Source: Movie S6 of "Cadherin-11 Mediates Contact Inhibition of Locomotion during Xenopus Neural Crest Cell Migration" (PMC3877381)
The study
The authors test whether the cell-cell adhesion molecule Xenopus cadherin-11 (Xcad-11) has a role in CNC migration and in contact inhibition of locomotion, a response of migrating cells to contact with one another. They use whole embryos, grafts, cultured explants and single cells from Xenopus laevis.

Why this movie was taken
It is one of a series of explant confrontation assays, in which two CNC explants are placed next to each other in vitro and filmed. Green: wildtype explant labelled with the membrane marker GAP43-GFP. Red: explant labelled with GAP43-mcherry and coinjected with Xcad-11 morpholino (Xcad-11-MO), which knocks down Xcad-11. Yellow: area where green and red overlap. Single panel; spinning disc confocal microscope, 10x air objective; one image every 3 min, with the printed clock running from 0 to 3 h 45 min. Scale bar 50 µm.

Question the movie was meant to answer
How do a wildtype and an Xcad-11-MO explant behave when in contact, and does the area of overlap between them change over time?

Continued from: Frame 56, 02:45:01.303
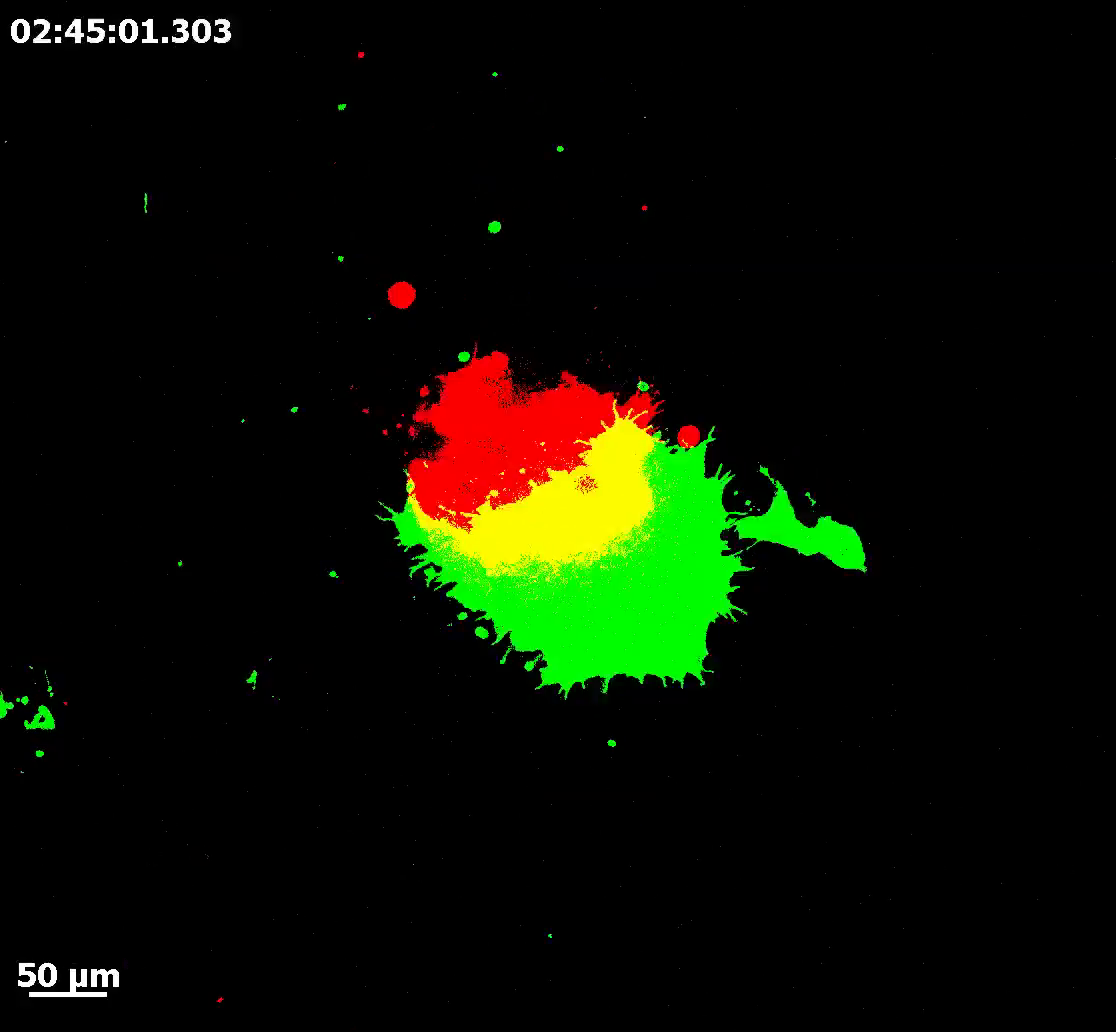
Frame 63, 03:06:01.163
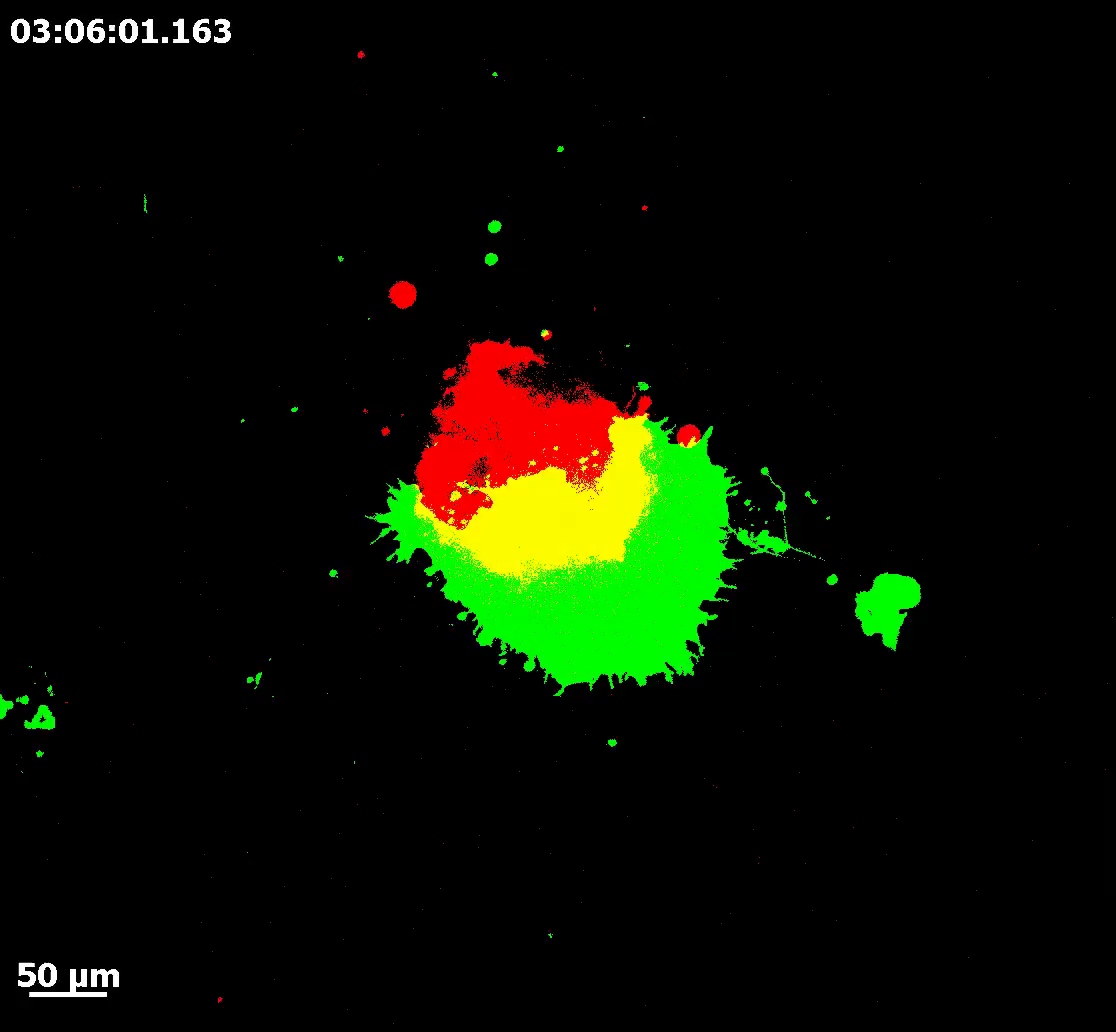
The outlying wildtype cell finally breaks free, probably because its rear adhesions fail under tension. It withdraws its rear branch by about 2:54 and stretches outward as a spindle, reaching roughly 135-140 µm in length by about 2:54-3:03. By 3:06 its rear has jumped roughly 90 µm toward a compact cell body, leaving beaded strands, probably retraction fibres and membrane remnants, beside the explant. So abrupt a recoil suggests stored tension, and the renewed rear contact I linked to co-attraction may have been mainly a tether.

At the heterotypic contact, wildtype cells redistribute rather than withdraw together, and total overlap ends almost unchanged. The lobe nearest the outlying cell loses its long filopodia and narrows as a notch deepens by about 20 µm beside it, while GAP43-GFP pushes about 10 µm further over or under morphant cells mid-front. GAP43-mCherry barely advances. The overlap thus persists, consistent with weak but not absent repulsion.

The morphant explant's lateral break narrows to about half by 2:54 but partly reopens by 3:00. Such fluctuation suits cells loosening and rejoining at the margin, or thin cells dipping below detection, and does not rule out damage. Its far side thins and one corner extends outward.

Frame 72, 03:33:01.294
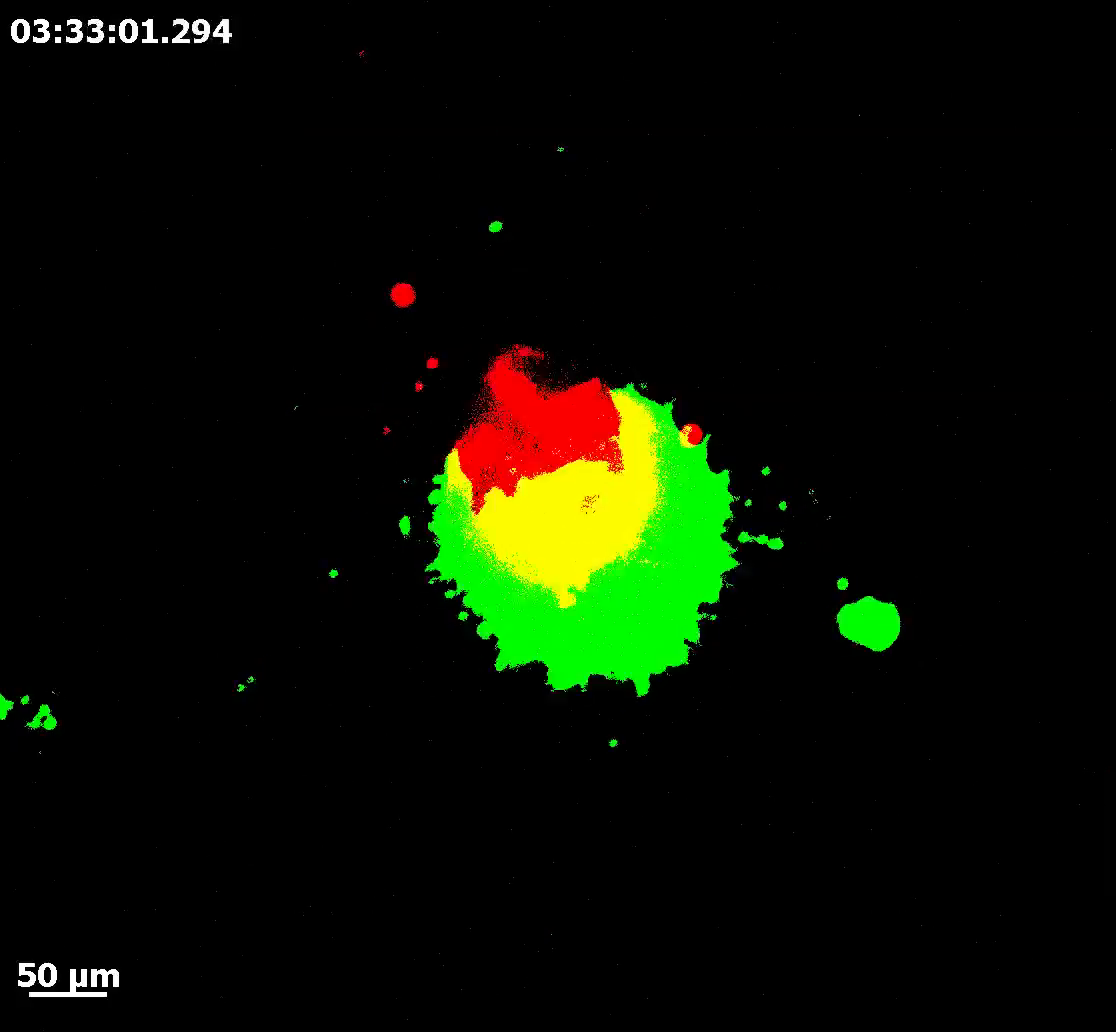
The two explants pull together into one compact, rounded mass instead of separating. The wildtype side lobe draws in by about 30 µm, mostly after 3:18, and the morphant edge next to it moves inward by about 20 µm. Meanwhile, wildtype cells extend roughly 20 µm along both morphant flanks, including the end where they had lost ground. GAP43-mCherry still reaches deeper, with a narrow tongue about 15-20 µm further over or under wildtype cells by 3:33. Overlap therefore claims a growing share of the shrinking morphant explant. Persistent adhesion with weak repulsion could explain this, but so could actomyosin contraction or declining explant health. Many long wildtype filopodia shorten to blunt stubs, though dimming or focus drift may exaggerate that loss.

The outlying wildtype cell rounds up by 3:12, and its abandoned strands fragment into beads. It shifts about 15 µm back by 3:18 and then stalls, so breaking free has not launched sustained migration; it probably lost polarity or traction after recoil.

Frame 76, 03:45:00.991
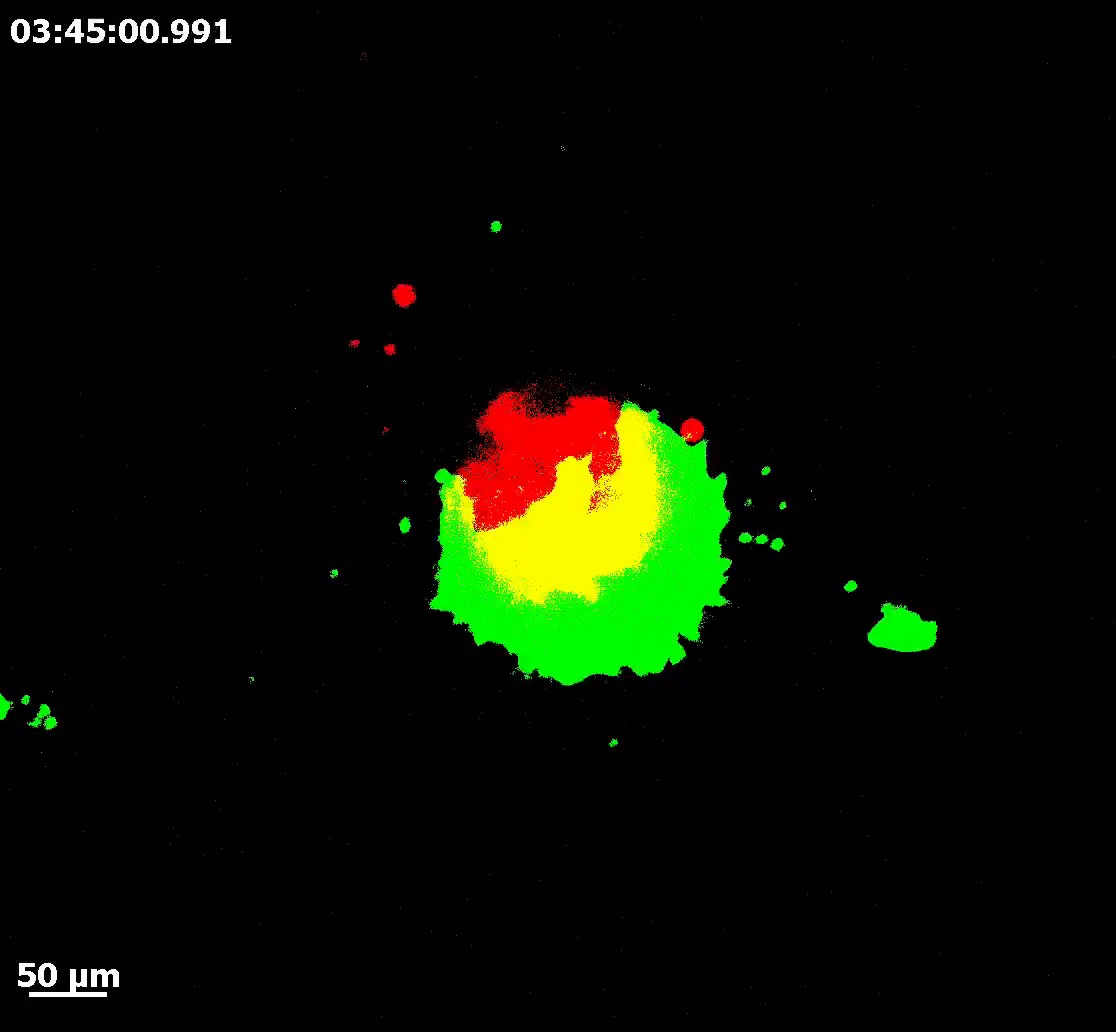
The joined explants keep compacting, mainly because the morphant mass draws into the wildtype one. The morphant far corner retracts by about 25-30 µm, most of it by 3:39, while the opposite wildtype edge barely moves. Contractility or continued translocation could drive this. Reciprocal invasion does not accelerate: the narrow GAP43-mCherry tongue withdraws by 3:36, although a broader front beside it gains roughly 10 µm. GAP43-GFP slips back by up to about 20 µm along one half of the front, leaving a projection mid-front. Overlap therefore persists without further growth in area.

Over the whole movie, overlap expands from about 14% to about 61% of the morphant area. In the study's wildtype-wildtype pair it grows only from about 3% to 10% of the GAP43-mCherry explant over the same time, so the deep overlap fits weakened contact inhibition after Xcad-11 loss. That pair also stays joined, so failure to separate is not in itself a sign of the defect, and stacking and compaction contribute here.

The outlying wildtype cell re-forms angular protrusions by 3:39 and then moves about 20 µm outward, so its stall was temporary and it probably regained traction and polarity.

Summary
Cranial neural crest cells normally disperse by contact inhibition of locomotion: on collision they collapse protrusions, repolarise and separate. This depends on cadherin contacts and Wnt/PCP signalling; blocking N-cadherin, for example, lets neural crest explants invade each other [PMC2913244]. Here a wildtype explant meets one depleted of Xcad-11. They begin with a narrow overlap at 0:00, which is about twice as large by 1:00, as morphant membrane extends over or under wildtype cells. The morphant front advances again by 1:09. Wildtype cells withdraw locally by 1:45, narrowing the overlap temporarily. It widens again by 2:15, and both populations interpenetrate unevenly to 3:06. From about 3:18 the pair compacts into a rounded mass, and by 3:45 wildtype cells flank the morphant explant and overlap growth has stopped. Meanwhile one wildtype cell leaves the free edge, stays tethered for long periods and recoils free at 3:06. Weak contact repulsion could explain the deep overlap, but adhesion, explant spreading and contraction could contribute.

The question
The wildtype and Xcad-11-MO explants stay in contact and overlap more and more over time. The overlap area is about 2,400 µm² at 0:00, roughly doubles by 1:00, and is about 2.5 times its starting value at 1:15, 3 times at 2:15 and 3.4 times at 2:45-3:06, despite brief losses around 0:51 and 1:45. It reaches about 3.7 times by 3:12 and then levels off, while its share of the shrinking morphant explant keeps rising, from 14% at the start to 61% at 3:45.

The movie answers the descriptive question clearly, and the study's other films help with the cause. Over the same time, overlap grows from about 3% to 10% of the GAP43-mCherry explant in the wildtype-wildtype pair, and from 1% to 3% when full-length Xcad-11 is restored to morphant cells. Both of those pairs also stay joined, and the wildtype overlap also roughly triples from its small start, so depth of overlap, not failure to separate, marks the morphant. This supports impaired contact inhibition, yet local withdrawals suggest some remains. The overlap here was already larger at the first frame, one projected view cannot separate cell mixing from stacking, and each condition is represented by a single pair in these films.

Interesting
1. Wildtype cells extend along both morphant flanks by 3:33-3:45, resembling partial engulfment, which the wildtype-wildtype pair does not show by that time. In other tissues the less cohesive or lower-tension population surrounds the other, so the morphant explant may not be the less cohesive one. Confidence is low, because stacking is unresolved. Confocal z-stacks and surface-tension measurements would test this.

2. Wildtype cells bear about 2-3 filopodia per 100 µm of edge for most of the movie and send out a leader, whereas the morphant edge bears about one or fewer and releases no clearly migrating cell. Xcad-11 is known from other work to promote protrusions through Trio and small GTPases and adhesion to fibronectin, and morphant cells round up and bleb [PMC4786774], so poor traction may itself limit separation. Confidence is low, because filopodia are also sparse on the wildtype GAP43-mCherry explant of the control pair and on the wildtype explant of the rescue pair. Isolated morphant explants, Xcad-11 or Trio rescue and Rac biosensors would test it.

3. The outlying wildtype cell's rear recoils about 90 µm between 3:03 and 3:06, then the cell rounds up, stalls and later re-forms protrusions. Rear tension may maintain its polarity. Confidence is high for the recoil and low for that role, as it is one cell. Laser-cutting tethers with traction-force and Rac imaging would test it.

